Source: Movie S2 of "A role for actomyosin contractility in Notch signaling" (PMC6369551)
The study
The authors work in the Drosophila pupal notum (dorsal thorax epithelium), where Notch-Delta signalling between cells sets the bristle pattern. They alter non-muscle myosin II and test whether its contractility matters for signalling, including signalling through long actin-rich protrusions on the basal side of cells.

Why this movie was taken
It is the lowered-myosin counterpart of a control movie (Movie S1). A sensory organ precursor (SOP, the signal-sending cell that makes a bristle) expresses, under neur-GAL4, GMCA (the GFP-tagged actin-binding domain of Moesin, which reports filamentous actin) and spaghetti squash AA, a non-phosphorylatable myosin regulatory light chain used to reduce myosin II activity. Live confocal imaging; single greyscale panel, brighter meaning more GMCA signal; each frame is a maximum projection over 2.1 µm. The printed clock runs from 0 to 1800 s over 361 frames, so about 5 s per frame. Scale bar 10 µm.

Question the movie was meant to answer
What are the shape and behaviour over time of an SOP cell's basal protrusions when myosin II activity is lowered, and do they differ from control?

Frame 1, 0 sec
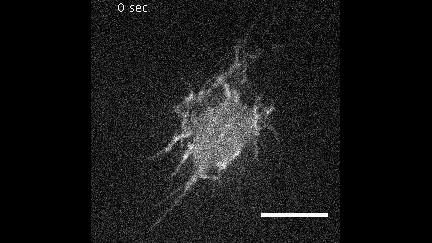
The SOP is an epithelial cell committed to making a bristle. It presents Delta, which activates Notch in its neighbours and keeps them from taking the same fate. Cells it touches directly receive the signal at their shared borders. Cells farther away are thought to be reached through basal protrusions, whose actin bundles carry membrane, and ligand, beneath the epithelium. Notch activation needs a pulling force on the ligand-receptor pair, so myosin II could matter by tensing these contacts or by shaping and retracting the protrusions. Here Squash AA, which cannot be phosphorylated, should lower myosin activity in the SOP itself, leaving the receiving neighbours unaltered.

At the start, this SOP still builds an extensive basal array: GMCA marks filamentous actin in several tapering protrusions around a cell body about 9 µm wide. Three run in roughly the same direction from one side, the longest about 10 µm, with actin densest near their bases and thinning toward the tips. The opposite side carries a broader, branched extension, and short spikes occupy another flank. Lowered myosin activity therefore has not abolished protrusions. Whether they extend, sway and retract normally cannot be judged from one frame, and neighbours are invisible because they lack GMCA.

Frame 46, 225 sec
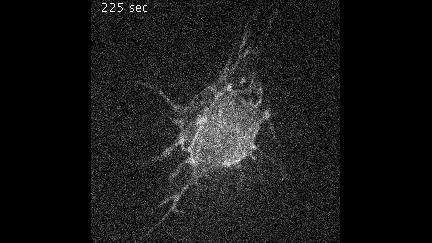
The SOP is remodelling its basal array quickly, so actin assembly at protrusions continues with Squash AA present. On a flank that carried only short spikes, the cell sends out a new thin process. It is recognisable by 75 s at about 3 µm and reaches about 7 µm by 195 s, roughly 2 µm/min. That pace fits filament polymerisation at the tip, which does not itself need myosin contraction, although a process tilting into the thin imaged slice could add to the apparent growth.

The longest protrusion keeps its direction and near-10 µm reach. It has been forked or doubled near its middle since the start; around 180-195 s actin gathers at the fork, and by 225 s one side branch is nearly 4 µm long. Its shorter neighbour loses the dense actin it had until 75 s, suggesting bundle thinning or disassembly. On the opposite side, the branched extension now appears as long, slender processes. No long protrusion has fully retracted; whether lowered myosin slows withdrawal needs longer observation and the control.

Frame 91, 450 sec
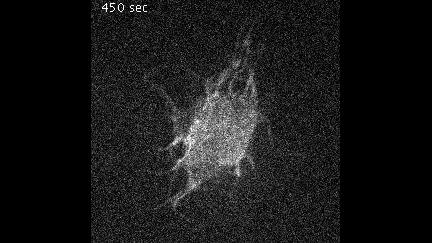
The SOP now shortens protrusions as well as building them, so lowered myosin activity has not frozen the basal array. The original shaft of the longest protrusion falls from about 10 to 7 µm between 300 and 375 s, roughly 2.5 µm/min, and is gone beyond the fork by 395 s. Meanwhile its side branch, which had grown to about 7-8 µm, becomes the longest arm and then shortens, leaving a reach of 6-7 µm by 450 s. Actin gathers at the protrusion's base from about 340 s and widens into a wedge continuous with the body. Tip disassembly with rearward actin flow could explain this, perhaps helped by residual myosin activity; shafts tilting out of the thin slice could contribute.

On the flank away from these, a very thin process turns sharply at a fixed elbow around 350-370 s and extends to about 10 µm by 425 s. It probably follows an unlabelled neighbour's edge. The process that grew out earlier persists but dims and bends at its tip. The shortening does not show that withdrawal is normal: its rate must be compared with control.

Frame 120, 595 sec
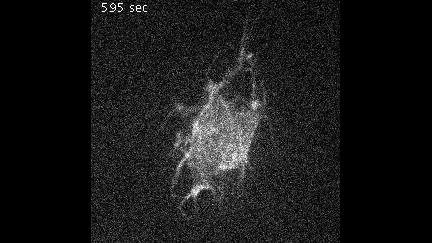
The SOP keeps redistributing actin among its protrusions and begins to join some of them. A spike with a dense root about 2.5 µm long and a faint outer part at 450 s swings toward the formerly longest protrusion; by about 530 s it is a curved process of 6 µm whose tip meets that protrusion's end, by adhesion or overlap. Its neighbour, actin-rich until 545 s, breaks down to a short remnant with a small ring. The thin process that grew out early dims and loses its distal part only by about 560-575 s, leaving a bent root, probably by bundle disassembly, though leaving the slice is possible. The elbowed process keeps its 10 µm course.

In the formerly longest protrusion, the wide base narrows to a faint bridge while GMCA concentrates just beyond it, forming a bright arch with thin loops by 595 s. Actin therefore compacts within the protrusion, which weakens my idea of steady rearward flow into the body. Residual myosin or filament crosslinking could do this.

On the opposite side, the looped processes resolve into two main strands that converge and share a thin distal process. A new fine process also rises from the corner beside them from about 540 s.

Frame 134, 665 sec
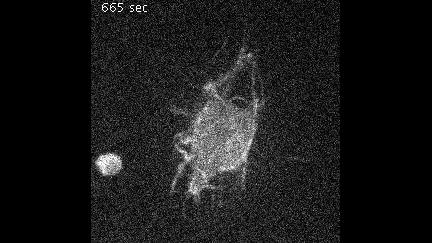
The SOP reorganises where its protrusions join the body while a few fine processes still extend. In the formerly longest protrusion, actin refills the faint bridge: from about 620 s the body's signal reaches the bright arch, and by 665 s a blunt, actin-rich stub replaces it. The thin loops beyond it merge into one wider loop around 625-640 s and persist more faintly. The dense focus stays nearly in place, so the base probably filled outward to it rather than the focus being pulled inward. The earlier narrowing was therefore not detachment.

On the adjoining flank, the remnant keeps its small ring, and its curved neighbour stays near 5 µm, linked to the stub by a faint strand. Opposite, the body margin draws back from an actin-rich node, leaving a thin strand, which suggests that the node is anchored; the fine process beside the node lengthens. The elbowed process loses its inner part by about 635 s while its far segment remains, so it probably thinned or left the slice rather than withdrew.

A smooth, round, fluorescent body about 4 µm across enters at 655 s, moving nearly 3 µm in 10 s. That is too fast for typical crawling, so it is probably carried by haemolymph: a small haemocyte, part of one within the slice, or a fragment of a dead cell. Moving labelled bodies under the pupal notum have been read as haemocytes or fat body cells [PMC10958205]. No contact with the SOP is visible.

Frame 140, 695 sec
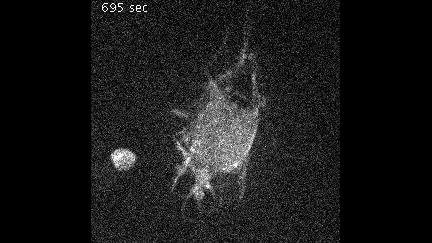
The SOP draws one thick protrusion out into finer tips, an actin rearrangement that goes on with Squash AA present. The blunt stub narrows from about 675 s while the dense GMCA focus persists at its end, and the thin, curved processes around it, which continue the earlier loops, now read as separate roots. Probably one tip network is being resolved into bundles, which polymerisation and crosslinking could do without much contraction. A slender process from the nearby corner of the body also lengthens by 1-2 µm.

Opposite, the body refills the gap to the actin-rich node as a tapered wedge, so the earlier drawing back was reversible. The node stays almost in place, which still fits anchorage. The process beyond the converging strands becomes visible farther out, though it is too faint to separate growth from entry into the slice.

The round body slows steadily and nearly stops by 685-695 s, about 5 µm short of the nearest visible protrusion. Local flow may have slackened, or it may have adhered to an unlabelled surface; nothing shows the SOP capturing it.

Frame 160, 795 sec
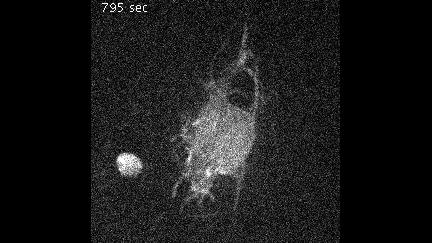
The SOP is shifting actin along its margin and within existing protrusions rather than gaining much reach. The dense GMCA beside the slender corner process gives way to a focus about 4 µm away, at the base of the fanned protrusion, by 780 s. Cortical flow could carry it, but so could disassembly at one place and new assembly at the other; neither shows that myosin is pulling. The fan keeps several short tips, but its stem broadens again, so its resolution into separate bundles was only partial. From about 720 s a thin strand runs across just beyond the tips, as if linking them.

Opposite, the process beyond the converging strands gains actin from about 760 s without reaching farther, suggesting a thickening bundle. One strand arches into the junction as a continuous curve while the other fades, as if actin were being redistributed between linked processes. The fine process from the node's corner now reaches about 9 µm and, by 755-795 s, its tip lies against the distal process, enclosing a wide loop.

On the flank facing the round body, one spike fades and others fold back toward the margin, though a new short one appears. The round body drifts only about 1 µm, without visible contact.

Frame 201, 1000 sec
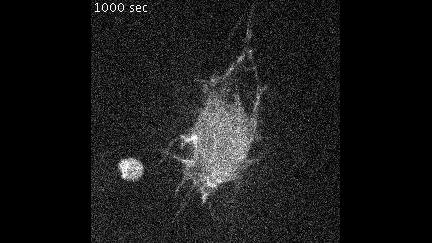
The SOP strengthens its longest link while consolidating shorter protrusions, so Squash AA has not stopped actin bundling or turnover. The distal process beyond the converging strands already ran faintly to the edge of the imaged field; between 795 and 900 s it gains actin along its length and carries a spindle-shaped swelling near the junction around 850-915 s, so this is thickening rather than shown growth. The strand that had faded condenses into a straight, actin-rich bundle about 7 µm long by 1000 s, while its arched partner thins and kinks. Straightness suggests tension, but bundle stiffness alone could produce it. The junction shifts about 1 µm outward, so its anchorage is not rigid. The wide loop beside it opens as the fine corner process fades near its root.

The fan collapses into one tapered tip by 900 s, briefly bears a thin extension, then shortens, correcting my idea that it was resolving into lasting bundles. The body margin fills in beside it as the slender corner process fades after about 955 s.

On the flank facing the round body, a thin loop stands out around 845-870 s and opens by about 905 s. By 965-1000 s, dense actin roots new spikes that curve toward each other, with no visible contact with the round body.

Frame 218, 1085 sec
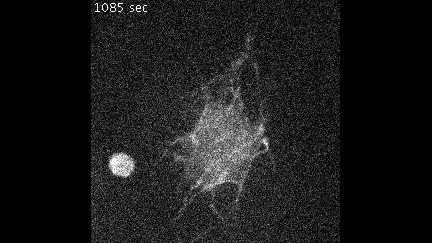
The SOP links neighbouring protrusions into loops, showing that actin-rich processes still reorganise with Squash AA present. On the flank facing the round body, the two curving spikes meet by about 1015-1030 s, and their triangular arrangement persists until 1070 s with a faint tip beyond the junction. Adhesion or bundle crosslinking could hold them together, though overlap is possible. A smaller loop forms on the opposite flank from about 1030 s. Meanwhile the short tapered tip of the former fan withdraws, and actin concentrates along the margin beside it, perhaps reusing freed filaments. Beside it, a thin process lengthens to about 7 µm by 1045 s.

Between 1080 and 1085 s, part of the triangle and the straight bundle dim together, while the smaller loop brightens and several processes stand out around a concave margin. Such a simultaneous switch probably reflects a shift in imaged depth, so it is not evidence for coordinated collapse and outgrowth; those processes were already faintly present by about 1045 s.

The round body drifts about 1 µm farther away, again without visible contact.

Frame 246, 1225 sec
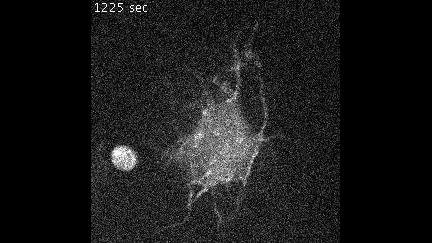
The SOP is turning separate processes into longer, linked strands, while a small process straightens and then shortens. On the flank away from the round body, the small loop condenses into a dense actin focus by 1110 s, then merges into the corner. From about 1110-1135 s a gently curved strand about 12 µm long can be followed from that corner to the distal network; pieces of it were visible before, so alignment or bundling of existing filaments probably contributes. A finer process of about 5 µm points outward from the same corner. The adjoining margin becomes actin-rich and straight, suggesting tension, possibly from residual myosin.

At the concave margin, the processes persist, so they were real structures. One has two roots from the outset, forming a Y whose distal part bends sideways from about 1165 s. The tips of the other two meet and form an arch by 1145-1200 s, again by adhesion or overlap.

Facing the round body, a thin hooked process straightens by 1180 s into a spike about 4 µm long with a beaded tip, nearly 3 µm short of it, then forks. From about 1205 s its tip draws back, by about 1 µm at 1225 s. The gradual change fits true retraction better than leaving the slice.

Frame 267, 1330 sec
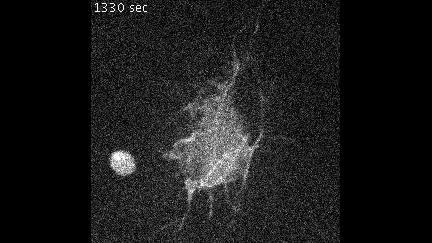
The SOP is consolidating its protrusion bases without gaining much reach, so filament bundling and turnover continue with Squash AA present. At the concave margin, the two roots of the Y shorten and merge from about 1260 s, and by 1330 s a single actin-rich wedge replaces them. Zippering of bundles by crosslinkers or membrane filling between them could do this without strong contraction. The arch between the other two processes opens by about 1280 s; the middle process straightens, and the corner process gains a second root, making a V. An actin-rich line also crosses the basal body from this corner, perhaps a cortical cable or a folded edge.

Facing the round body, the spike goes on shortening to an actin-rich nub by about 1255 s, some 2 µm or more over 50 s, so this SOP can withdraw a fine process. Dense actin then moves outward along the margin and by 1330 s outlines a short, broad extension. The round body wobbles by under 1 µm, still without contact.

Opposite, the body tapers into the straight bundle as actin fills its base. The 12-µm strand fades into segments, more in its distal half, so its continuity was temporary or depended on imaged depth.

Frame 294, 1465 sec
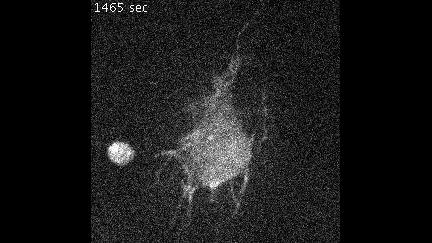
The SOP condenses a broad protrusion into slender ones and shortens another, so its turnover continues with Squash AA present. Facing the round body, the actin-outlined extension breaks into patches by 1375 s, while a core spike about 3.5 µm long persists and gains two or three finer branches from about 1375 s. Peripheral filaments probably disassembled as bundles were spared or formed anew. The round body drifts 1-2 µm without visible contact.

At the concave margin, the middle process shortens by about 2 µm, mostly between 1405 and 1450 s, as the margin draws to a point at its root and GMCA forms a bead near its tip. This resembles retraction, with the bead perhaps compacted actin, though its pace needs the control. The V at the corner persists and tightens. The line crossing the body fades within about 45 s, so it was not a stable cable.

The curved strand's corner link loses about half its contrast between 1395 and 1455 s but stays traceable, with its bend in the same place, and the outward process at that bend fades. The strand therefore thinned or tilted rather than broke, and its tension cannot be judged. The distal process now reads as one thin curve from the opposite bundle.

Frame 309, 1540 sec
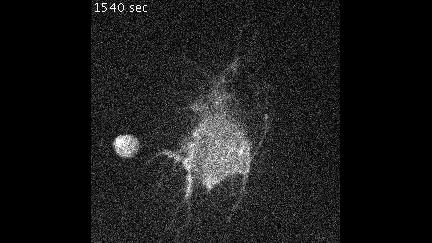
The SOP gathers branching actin into fewer, shared bundles at two corners of its base. At the corner below the round body, the converging strands compact into one dense bundle by 1500 s; from 1515 s, GMCA extends from it along the adjoining margin. By 1530-1540 s the spike facing the round body joins this bundle at a common root, and its arched tip brings it to about 6 µm. Crosslinking and new assembly could do this with little contraction. The round body moves about 1.5 µm obliquely toward the cell, still without visible contact.

At the opposite corner, the V becomes one thin, curved process by 1515 s, while the middle process is reduced to a pointed margin. Two roots joining from a shared tip fits zippering.

The curved strand's corner link stays thin but unbroken, and the strand's middle brightens around 1490-1515 s at the same position. This favours thinning or depth over severing and says little about tension. Meanwhile the opposite bundle and distal process lose signal, through disassembly or a depth shift.

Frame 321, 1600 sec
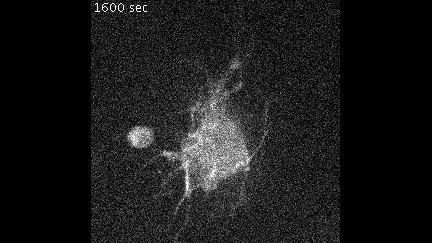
The SOP is trading actin between its spike and new side branches, so protrusion turnover continues late in the movie with Squash AA present. Facing the round body, the spike's arched outer part dims from about 1570 s but stays traceable, beyond a dense stub of about 3.5 µm with a small knob on its near side. The bundle in the shaft has therefore thinned or tilted rather than disassembled. The neighbouring dense bundle persists, and the fine, forked processes between it and the spike cross and rearrange.

Opposite, the bundle that had dimmed sends out a side branch from about 1550-1560 s, roughly 3 µm long by 1580 s. It curves up to the bundle's actin-rich node and closes a loop by about 1585-1590 s, by adhesion or overlap; the distal process stays faint. At the base of the body, the curved process fades while actin lines the margin between its corners and, from 1590 s, a streak inside the body.

The curved strand reads clearly as continuous again. The round body stays nearly still until 1570 s, then moves about 2 µm toward the SOP, coming within about 2 µm of the spike's knob around 1590 s without visible contact.

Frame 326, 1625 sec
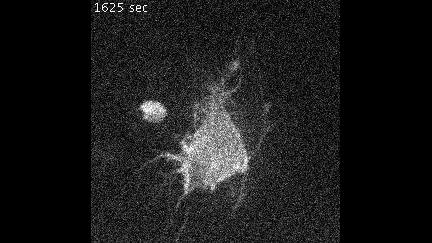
The SOP thickens the outer part of its spike facing the round body within about 15 s, with Squash AA still present. The thin arched shaft that had dimmed brightens from 1605-1610 s and shows a reach of about 7 µm by 1620 s. Because the shaft was there already, actin refilled it or it tilted back into the slice; this is not new outgrowth. Just above its root, actin gathers from 1615 s into a bright focus on a small bulge, probably local assembly.

Opposite, the loop between the side branch and the actin-rich node holds its shape, so the two remain associated. The curved strand dims near its corner without clear recoil, while the curved process at the base regains signal. The streak inside the body fades, so it was transient.

The round body moves over 4 µm along the flank and becomes oval and uneven, about 1.4 times longer than wide at 1620 s. It is not stretched along its path, so movement during the stack does not explain the shape. A deformable cell is more likely than inert debris, though rotation of an irregular body could look similar. The spike bends away from it.

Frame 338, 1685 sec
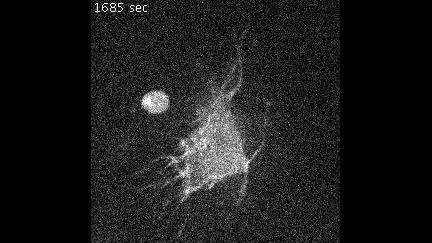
The SOP extends thin processes on the flank facing the round body while redistributing actin at their roots, so outgrowth remains active late with Squash AA present. Below the arched spike, one prong of the already branched group lengthens from about 4 µm at 1655 s to about 7 µm by 1685 s, running roughly parallel to the spike. At 5-6 µm/min this is faster than the outgrowth seen early on, so entry into the slice may contribute. The arched spike gathers actin partway along its shaft and acquires short side branches. The bulge above it becomes a stubby spike, curls into a small loop by about 1665-1675 s, then opens. The dense bundle along the adjoining margin thins as actin lines the base.

At the far end, the node disperses as the loop narrows into two close strands and the distal process regains signal, so it had not been lost for good. The curved strand's corner link brightens by 1665 s, again favouring depth or thinning over severing.

The round body slows after 1645 s and stays oval until about 1670 s, rounding only partly by 1685 s, so its shape outlasts its movement, consistent with a deformable cell.

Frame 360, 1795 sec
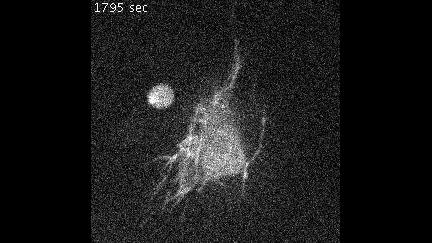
Near the end of the recording, the SOP is gathering actin at protrusion roots and merging strands while its reach shortens in places. On the flank facing the round body, the long lower prong keeps its reach until about 1710 s and loses its outer half by 1725 s, quickly enough that leaving the slice is as likely as retraction. GMCA builds up in the neighbouring bulge, and by 1795 s a dense patch there roots an arched, branched spike, with several slender processes beside it. The basal margin loses its actin line as streaks appear inside that part of the body, suggesting cortical filaments are rearranging, though a depth shift is possible. Farther along this flank, small gaps behind a thin marginal strand give way to one clearer gap by about 1760 s.

At the far end, the two strands narrow their loop from about 1715 s and by 1750-1770 s form one curved process, probably by zippering. The curved strand stays about 10 µm long with the same bend, so it is among the steadiest structures in the array.

Under Squash AA the SOP is thus still forming, joining and losing protrusions; whether their shape or speed is normal needs the control.

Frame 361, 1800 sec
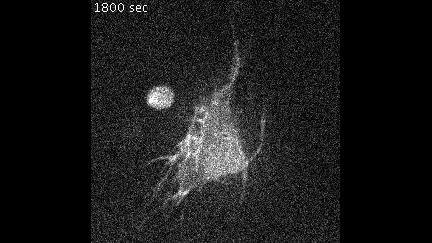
The SOP ends the recording with its basal array still extended and its layout essentially unchanged, as expected over a single 5 s step. On the flank facing the round body, the arched spike reads a little more smoothly, but it had the same course over the preceding 20-30 s, so no new growth or swing is shown. Small changes in brightness at the bundle root, the marginal gaps and the basal processes cannot be separated from noise or depth change. The far-end process and the curved strand keep their positions, which fits both being held along much of their length, perhaps by unlabelled neighbours or matrix.

The round body keeps its shape and place beside the flank, again without visible contact.

With Squash AA present, this SOP has kept forming, linking and losing protrusions for 30 min; normal shape, speed or signalling cannot be inferred without the control.

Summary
The SOP presents Delta to neighbours, and its actin-rich basal protrusions are thought to carry that signal to cells beyond its border. GMCA reports their filamentous actin. With Squash AA present, the SOP kept remodelling this array for 30 min. At 0 s it already had protrusions about 10 µm long. A new process grew at roughly 2 µm/min between 75 and 195 s, a pace polymerisation could provide. The longest protrusion shortened at about 2.5 µm/min (300-375 s), became a stub by 665 s, drew out into short tips, then collapsed by 900 s. A fine spike withdrew over 1205-1255 s, so retraction still occurs. Elsewhere, processes met in loops (530 s, 1015-1070 s, 1585 s), merged at shared roots (1260-1330 s, 1515 s) or zippered into one (1715-1770 s), and a curved strand about 12 µm long formed by about 1135 s and lasted, thinning at times. At 1800 s the array was still extended. Several sudden changes, notably at 1085 s, probably reflect shifts in imaged depth.

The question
The movie answers this partly. Under Squash AA, the SOP's basal protrusions are thin, tapering, often curved, branched or looped, and commonly 3-10 µm long. They change over tens of seconds to minutes by extending, shortening and merging. In the control movie (S1), the SOP also carries many thin protrusions that turn over within minutes. They look straighter and less looped, and two of about 15 µm reach a labelled neighbour at the start, the last being lost around 250-300 s. When compared at similar detected protrusion length, the two cells kept a similar share of protrusion area after 240 s (about one fifth), and the difference in loops depended on detection sensitivity. The pair therefore shows no clear difference in turnover, and one cell per condition in a 2.1 µm slice cannot settle length, lifetime or retraction rate. For unperturbed notum, a mean filopodial lifetime of about 500 s has been given [PMC3104346]. Myosin activity is not reported, so residual contractility is possible, and neither Delta nor the neighbours' Notch response is visible.

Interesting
1. Sister protrusions repeatedly join into loops and shared bundles (1015-1070 s, 1145-1260 s, 1585 s, 1715-1770 s). Self-adhesion or filament crosslinking could limit how many separate contacts the SOP makes. I am moderately sure they associate; overlap remains possible. Test: a membrane marker with high-resolution z-stacks, comparing several control and Squash AA cells.

2. Some thin processes keep fixed courses. One turns sharply at an elbow (350-425 s) and holds it until about 600 s; the curved strand keeps its bend from about 1135 to 1800 s, even when its corner link dims by half (1455 s). They may follow a neighbour's edge or matrix. Confidence is low to moderate. Test: label neighbours and basement membrane, and cut the strand by laser to measure recoil in both genotypes.

3. A round fluorescent body about 4 µm across arrives at 655 s and later travels about 10 µm along the flank, passing within about 2 µm of a spike near 1590 s without visible contact, and is oval at about 1620-1670 s. It may be a haemocyte, perhaps holding labelled debris, or a cell fragment. Confidence is low. Test: a haemocyte marker in a second channel.

